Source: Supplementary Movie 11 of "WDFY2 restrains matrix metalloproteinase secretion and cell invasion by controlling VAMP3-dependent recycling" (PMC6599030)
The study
The authors ask what WDFY2, a protein with a lipid-binding FYVE domain and WD40 repeats, does in the endocytic pathway of cultured human cells. They image it live with markers of different endosomal compartments, and study the trafficking of membrane cargo.

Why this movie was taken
It compares WDFY2 with Rab4, a small GTPase used as a marker of the fast recycling pathway. GFP-WDFY2 is green and mCherry-Rab4 is red; yellow means both signals overlap. There is a single panel, a close-up of endosomes in a living cell, with no drug or knockout mentioned. The cells are most likely hTERT-RPE1, the paper's main line, but the caption does not say so. Images are deconvolved widefield. The printed clock runs from 0 to 60 sec over 31 frames, which suggests about 2 s per frame, although the caption says images were acquired every second. Scale bar 1 µm.

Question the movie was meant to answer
Where are WDFY2 and Rab4 on endosomes and any structures connected to them, relative to each other, and does this change over time?

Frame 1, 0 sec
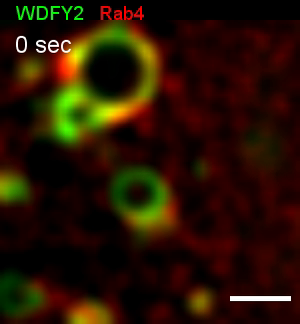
Early endosomes receive internalised cargo and sort it: some stays in the vacuolar body and moves toward degradation, while the rest is drawn into narrow tubules and small carriers that return to the plasma membrane. Rab4, a prenylated GTPase, is known to occupy membrane domains serving the fast return route. WDFY2 has a FYVE domain, which in other proteins docks onto PI3P, the lipid made by Vps34 on early endosomes; its WD40 repeats probably bind partner proteins. The movie asks whether WDFY2 shares Rab4's domains, including any tubules, and whether that arrangement holds over a minute.

At the start, both proteins sit on the limiting membranes of swollen endosomes, the largest just over 1 µm across, with unlabelled lumens. They share membrane unevenly. On the largest endosome they overlap along much of the rim, but Rab4 concentrates in patches on its flank and lower edge, while WDFY2 dominates a small adjoining ring-shaped compartment. The medium endosome below carries WDFY2 all round, with Rab4 gathered at one pole. This suggests a mosaic of domains on single endosomes. Whether the small ring is a bud, a looping tubule or a docked neighbour cannot be told from one frame. Smaller structures carrying both proteins may be carriers or small endosomes.

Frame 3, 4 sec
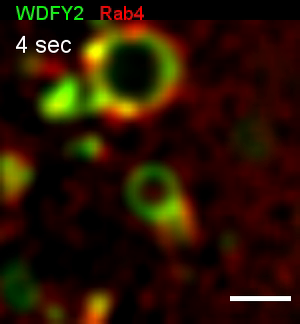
The medium endosome is drawing its Rab4-rich pole out into a tapered extension, as expected where recycling membrane is pulled from the vacuolar body, probably by motors on microtubules with sorting coats shaping the neck. Over 4 s this pole lengthens to roughly half a micrometre. WDFY2 brightens at its base and continues into it, while Rab4 is strongest along its outer side and toward the tip. WDFY2 therefore enters the emerging tubule rather than staying on the vacuole, though sequential capture of a moving endosome could exaggerate the offset.

On the large endosome, the WDFY2-rich ring opens and condenses into a compact body, still joined to the rim by weaker WDFY2 signal. That favours a looping tubule or bud over a separate vesicle, but fission is not shown. Rab4 is weak here at first, then enters the body by 4 s, so this is WDFY2-enriched rather than WDFY2-only membrane. Rab4 stays patchy around the rim. A faint WDFY2 strand reaching toward the medium endosome at 0–2 s gives way to a small body between the two, with Rab4 at one edge; it may be a carrier or membrane moving through focus.

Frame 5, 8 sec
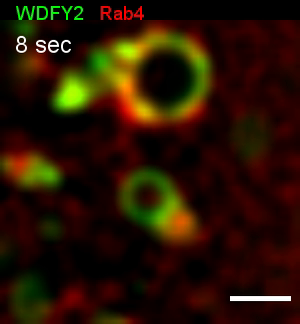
The large endosome now carries a WDFY2-coated tubule. By 6 s a continuous stalk nearly 1 µm long joins the rim to a bright bulb, confirming that the earlier ring and compact body were probably parts of one tubule. The endosome slides about half a micrometre away over the interval; the bulb at first stays put while the stalk extends, then follows, as expected for attached membrane under tension, perhaps with its tip held on a microtubule. By 8 s the stalk is fainter and beaded, which could be thinning, tilt out of focus or the start of fission. Rab4 is also on this tubule, nearly as strong in the bulb as on the rim, but WDFY2 is enriched there so much that Rab4 looks sparse beside it.

Rab4 also forms a WDFY2-free protrusion on the lower edge at 6 s. By 8 s its peak lies about 40° further round the vacuole, on the flank below the tubule, as a broad patch; the domain may slide, or the vacuole may turn. The medium endosome's extension stops lengthening and rounds up, with Rab4 at its tip and WDFY2 at its neck. The two proteins thus share endosomes and tubules but are enriched in different subdomains.

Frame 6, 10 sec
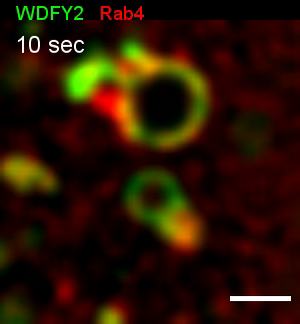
The large endosome appears to roll by about 30° as it slides, carrying separate WDFY2-rich and Rab4-rich protrusions round with it. Its vacuole moves about 0.4 µm toward the medium endosome, while the WDFY2 bulb, a second WDFY2 spot and the Rab4 projection all turn the same way round its centre by 25–40°. The bulb itself moves about 0.4 µm in the opposite direction to the vacuole, so its tip is not simply held in place; it may be pulled or swung as the endosome turns.

The bulb stays joined to the rim by a short curved arm, which weakens the earlier hint of fission at 8 s, and carries Rab4 at close to rim level. Just beside it, Rab4 forms a stout, WDFY2-poor projection from the flank, probably the domain that stood on the lower edge at 6 s. A docking Rab4 carrier could look similar. Its tip nearly touches the bulb, yet WDFY2 hardly enters it. The second WDFY2 spot, against the rim at 8 s, now caps a short stem whose base carries both proteins.

The medium endosome keeps its WDFY2 neck and Rab4 tip, so that polarity outlasts its elongation.

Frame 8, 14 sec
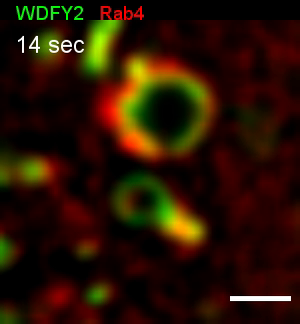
The large endosome appears to release its WDFY2 tubule, probably by scission. By 12 s the curved arm is gone and the bulb has become an elongated structure beyond a dark gap of roughly half a micrometre, across which WDFY2 falls to about a fifth of the level that bridged it at 10 s. It is still separate at 14 s, with its far end leaving the field. A severed tubule held or pulled along a microtubule would behave this way, but a thin or out-of-focus link could remain, and no cut is seen directly.

The departing membrane carries both proteins: its Rab4 is about as strong as the rim's, though WDFY2 is more enriched. The WDFY2-poor Rab4 projection stays behind and shortens into a broad flank patch, joined by a stronger patch lower on the rim. Rab4 therefore divides between the tubule and a separate domain on the vacuole. The remaining WDFY2 stem shrinks to a short bud where both proteins overlap.

The medium endosome's extension lengthens and narrows again as its vacuole draws back about 0.2 µm while the tip advances. WDFY2 still marks the base but now overlaps Rab4 to the tip, so the neck–tip separation is only partial.

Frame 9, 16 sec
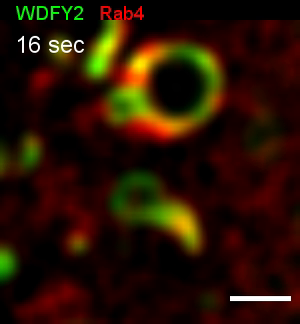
The large endosome appears to push out a new WDFY2-rich bud, about half a micrometre wide, from the flank where Rab4 dominated 2 s earlier. The vacuole moves almost half a micrometre away from the medium endosome while the bud sits near the old flank position, so trailing, tethered membrane could explain it. Its faintly hollow centre suggests a swollen bud or looping tubule, though a small endosome docking from another plane is possible. Rab4 now flanks its base as two strong patches, leaving only weak signal at its outer edge; the domains have rearranged without mixing. The earlier overlapping bud flattens into the rim.

The detached tubule remains separate, with the weakest WDFY2 in the gap so far, and its near end barely moves although the vacuole does, which supports scission. It still carries both proteins, Rab4 being most evident in its farther part.

The medium endosome's extension bends into a hooked tubule nearly 1 µm long. WDFY2 runs from neck to tip, with Rab4 strongest around the bend.

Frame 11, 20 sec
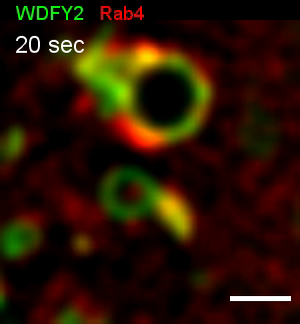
The large endosome regains a WDFY2-positive connection to the tubule it seemed to have released. By 18 s the bud reaches the tubule's near end while the vacuole stays almost still, and WDFY2 in the former gap returns to the level seen before separation. By 20 s it runs unbroken from rim through bud to tubule, with a fainter bridge carrying both proteins beside it. From 18 to 20 s vacuole and tubule shift together by roughly a quarter micrometre, as attached or docked membrane would. This could be docking, re-fusion or an old thin link returning to focus, so the scission inferred at 14–16 s is now less certain. Overlap at this resolution cannot show that the membranes are continuous. Rab4 still flanks the bud's base, WDFY2-poor below but more overlapping above.

The medium endosome rounds up while its hooked tubule straightens, keeping its length of about 1 µm. WDFY2 brightens at the neck at 18 s, then fades there by 20 s, but no gap opens and both proteins overlap along the outer segment. Rab4 is thus concentrated in this tubule, while WDFY2 also stays on the vacuole.

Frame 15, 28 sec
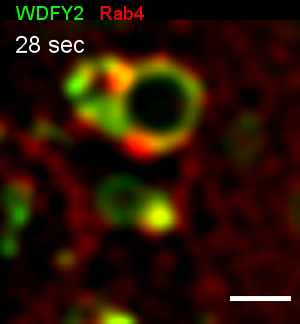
The large endosome gathers its WDFY2 tubule back against its flank and folds it into a loop, so membrane that seemed on its way out stays with the vacuole. The arm still points away at 22 s, bends by 24 s and by 26 s encloses an unlabelled gap about 0.3 µm wide, which widens by 28 s. Lost outward pull, with curvature from coats or microtubule tethers, could do this; a small docked vacuole could look similar. The loop stays beside the endosome as it shifts, so the scission inferred at 14–16 s probably was not a lasting release. WDFY2 dominates its base and far end, while Rab4 concentrates where the loop meets the upper rim and in a patch below the base.

The medium endosome's tubule shortens from nearly 1 µm to about half a micrometre, a compact bulb against the vacuole by 28 s. WDFY2 brightens in this bulb while the vacuole's WDFY2 dims by about a fifth; Rab4 hardly changes, having been concentrated there already. This suggests retraction with WDFY2 crowding into the shorter tubule, though tilt or focus could contribute.

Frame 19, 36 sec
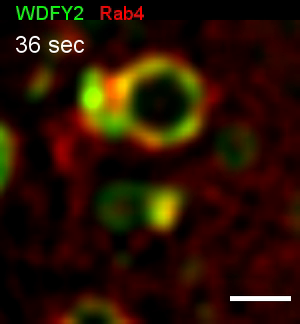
The large endosome pulls its looped tubule in tighter, then lets its upper end swing free, so the WDFY2 membrane is being remodelled rather than shed. The loop's unlabelled gap closes by 30 s, and by 32 s the arm lies along the flank with a strong Rab4 patch between it and the rim. At 34 s a narrow gap opens between the arm's upper end and that patch, while WDFY2 still links its lower end to the vacuole. A folded tubule attached at its base fits this better than a docked vacuole, and the upper junction seen at 28 s may have been mere contact. The vacuole ends close to where it began, so vacuole movement alone does not explain the refolding.

Rab4 also marks membrane that lacks WDFY2: at 32–34 s a faint strand about 1.5 µm long leads from beside the loop's base past the medium endosome, and fades by 36 s. It is probably a Rab4 tubule or a row of carriers, though a real link to the endosome cannot be shown. Rab4 keeps the inner patch but weakens on the lower rim.

The medium endosome keeps its bulb, which broadens into a stub where both proteins overlap, with Rab4 favouring the outer side by 36 s. No release is evident.

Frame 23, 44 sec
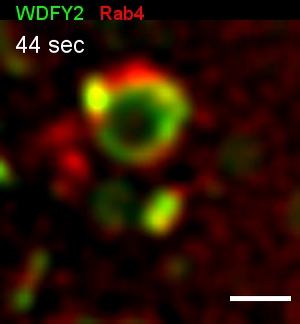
The large endosome draws its folded WDFY2 tubule in again, and Rab4 becomes concentrated in it as it shrinks. By 40 s the arm straightens into a tapered stalk flanked by WDFY2-poor Rab4 patches; by 44 s only a compact bulb abuts the rim, with WDFY2 and Rab4 both very bright. Rab4 there rises from about rim level to well above it, so the tubule first rich in WDFY2 now holds both. The bulb hardly moves while the vacuole shifts 0.4 µm after 42 s, partly toward the medium endosome, so vacuole movement helps bring them together. At 42 s WDFY2 fills the vacuole's outline, so focus is grazing its cap and some reshaping may be tilt. Rab4 spreads into a cap outside the WDFY2-rich rim. The lower Rab4 patch is gone from the flank; it may have merged with the bulb or left as a carrier, since Rab4-only structures lie nearby, though some were already there.

The medium endosome's stub stretches into a two-lobed tubule about 0.9 µm long at 40 s, then a shorter rod. WDFY2 and Rab4 overlap along it, with Rab4 strongest at the edges. Its link to the vacuole dims by 44 s, but the vacuole dims too and no clear gap opens.

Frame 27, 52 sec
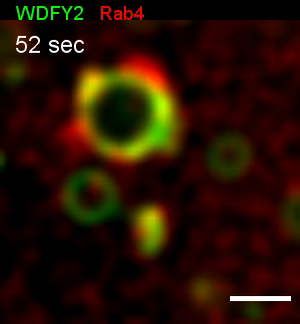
The medium endosome now comes closest to releasing its recycling tubule, although the break is not conclusive. A WDFY2 link persists at 46–48 s. By 50 s the tubule, about 1 µm long, lies about half a micrometre beyond a short, weakly Rab4-positive point on the vacuole, with no WDFY2 between them. Vacuole and tubule have jumped apart, each by roughly 0.4 µm, while the large endosome stayed put. Such opposite movement looks like recoil when a stretched link gives way, but being pulled apart along separate tracks would look similar. At 52 s the tubule has come back, facing a tapered WDFY2 corner across very weak signal, so a thin tether is still possible. Both proteins occupy the tubule, while the vacuole, now a sharper ring probably through focus, keeps WDFY2 with Rab4 near cytoplasmic background. Rab4 is thus sorted preferentially into the tubule.

The large endosome flattens its bulb into the rim, again without release, and a brief WDFY2-rich bud on the opposite flank subsides into a thickened rim. Its Rab4 cap persists. The nearby Rab4-only structures bridge to the rim at 46–48 s, then fade to a pointed WDFY2-poor projection, suggesting a separate Rab4 tubule or a docking carrier.

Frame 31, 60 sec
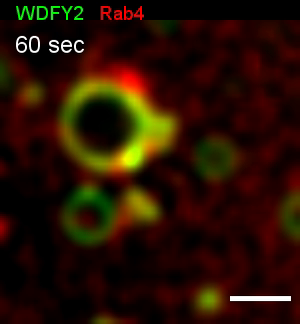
The medium endosome's tubule rejoins its vacuole and separates again instead of departing. WDFY2 spans the space at 54 s at near-rim strength, almost vanishes there at 56–58 s and returns by 60 s along with a Rab4-rich patch. A surviving tether moving in and out of focus, or repeated docking, could explain this; lasting release is never shown.

The vacuole also forms a WDFY2-rich point facing the large endosome. It tapers toward the larger rim at 56 s, WDFY2 bridges the two rims at 58 s, and a spot nearly twice as bright as the rest of its rim remains at 60 s after the bridge weakens. This may be a brief contact or a new bud; fusion is not shown.

The large endosome starts another WDFY2-rich protrusion. Its thickened flank splits into two buds at 54 s; the lower one stays a compact, bright WDFY2 spot on the rim, while a stub grows beside it to about half a micrometre by 60 s. The vacuole shifts about 0.2 µm in the last 2 s and the stub largely follows, so tension on a held tip is not evident. Rab4 overlaps the stub weakly and forms a patch at its base, but its WDFY2-poor cap persists, so the domains still mix only partly.

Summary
Early endosomes sort cargo by keeping some in the vacuole and drawing membrane for recycling into tubules. Here two endosomes carry WDFY2 around their rims, while Rab4 is patchier. The medium endosome gathers Rab4 at one pole, which extends by 4 s, hooks at 16 s, shortens to a bulb by 28 s and re-extends by 40–50 s. Both proteins occupy this tubule, while its vacuole keeps WDFY2 with Rab4 near background. The large endosome, whose rim carries both, extends a tubule by 6 s that is rich in WDFY2 but also carries Rab4, beside a WDFY2-poor Rab4 projection (6–14 s). That tubule seems detached at 12–16 s, reconnects by 18–20 s, then folds, gains Rab4 and subsides into the rim by about 52 s. A new WDFY2-rich stub grows by 60 s. The medium tubule separates at 50 s, rejoins at 54 s, and separates and rejoins again by 60 s. Lasting release is never shown. Motors and coats probably shape the tubules, and WDFY2 probably binds through PI3P; none of these is labelled. A tandem FYVE probe taken from WDFY2 is used elsewhere to mark PI3P membranes of different curvature, including tubules (PMC8325962).

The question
WDFY2 and Rab4 share endosomes and tubules but are not distributed identically. WDFY2 marks vacuoles and attached tubules; Rab4 concentrates in subdomains that overlap WDFY2 or lie beside it. On both endosomes the main tubule carries both proteins (12, 20, 36 s). The medium vacuole has little Rab4, whereas on the large endosome the tubule's Rab4 is near rim level at first, with WDFY2 more enriched, and exceeds it by 42 s. Rab4 also marks WDFY2-poor membrane: a projection (10 s), a strand (32 s) and a persistent cap (44–60 s). The pattern changes within seconds, partly because the large endosome rolls, but uneven sharing lasts. The movie answers location clearly and change partly, because resolution, focus and sequential capture limit judgments of continuity and mixing. It does not test WDFY2's function.

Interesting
First, tubules extend, retract, separate and reattach without confirmed release, so carrier formation may be limited by scission. Collapse is a known alternative to fission for endosomal tubules, and tubules last longer when spastin, which promotes fission, is missing (PMC5412567). The paper's GFP-WDFY2-only movie also shows a tubule extend and retract, so Rab4 expression is not required. Confidence is moderate for retraction, low for the cause, since focus could hide thin links. Fast volumetric imaging of endogenously tagged proteins with a cargo and a scission marker would test this.

Second, Rab4 occupies two kinds of membrane, tubules shared with WDFY2 and WDFY2-poor domains beside them. This could mean parallel exit routes or different maturation stages. Confidence is moderate for the pattern, low for the meaning, with only two endosomes. Expression level matters too: in the paper's movie of endogenously tagged WDFY2, its signal is mainly spots and short tubules on EEA1 rings, so the continuous WDFY2 rims here may partly reflect overexpression. Simultaneous two-camera super-resolution imaging of endogenous proteins with cargo, Rab5 and Rab11 could tell.

Third, the large endosome's bulb stays put while the vacuole moves (6, 44 s), and the medium vacuole and tubule jump apart at 50 s, suggesting tethered membrane under tension. Rolling at 8–12 s explains other movements, so confidence is low to moderate. Imaging microtubules and actin, then acutely disrupting each, would identify the tether.

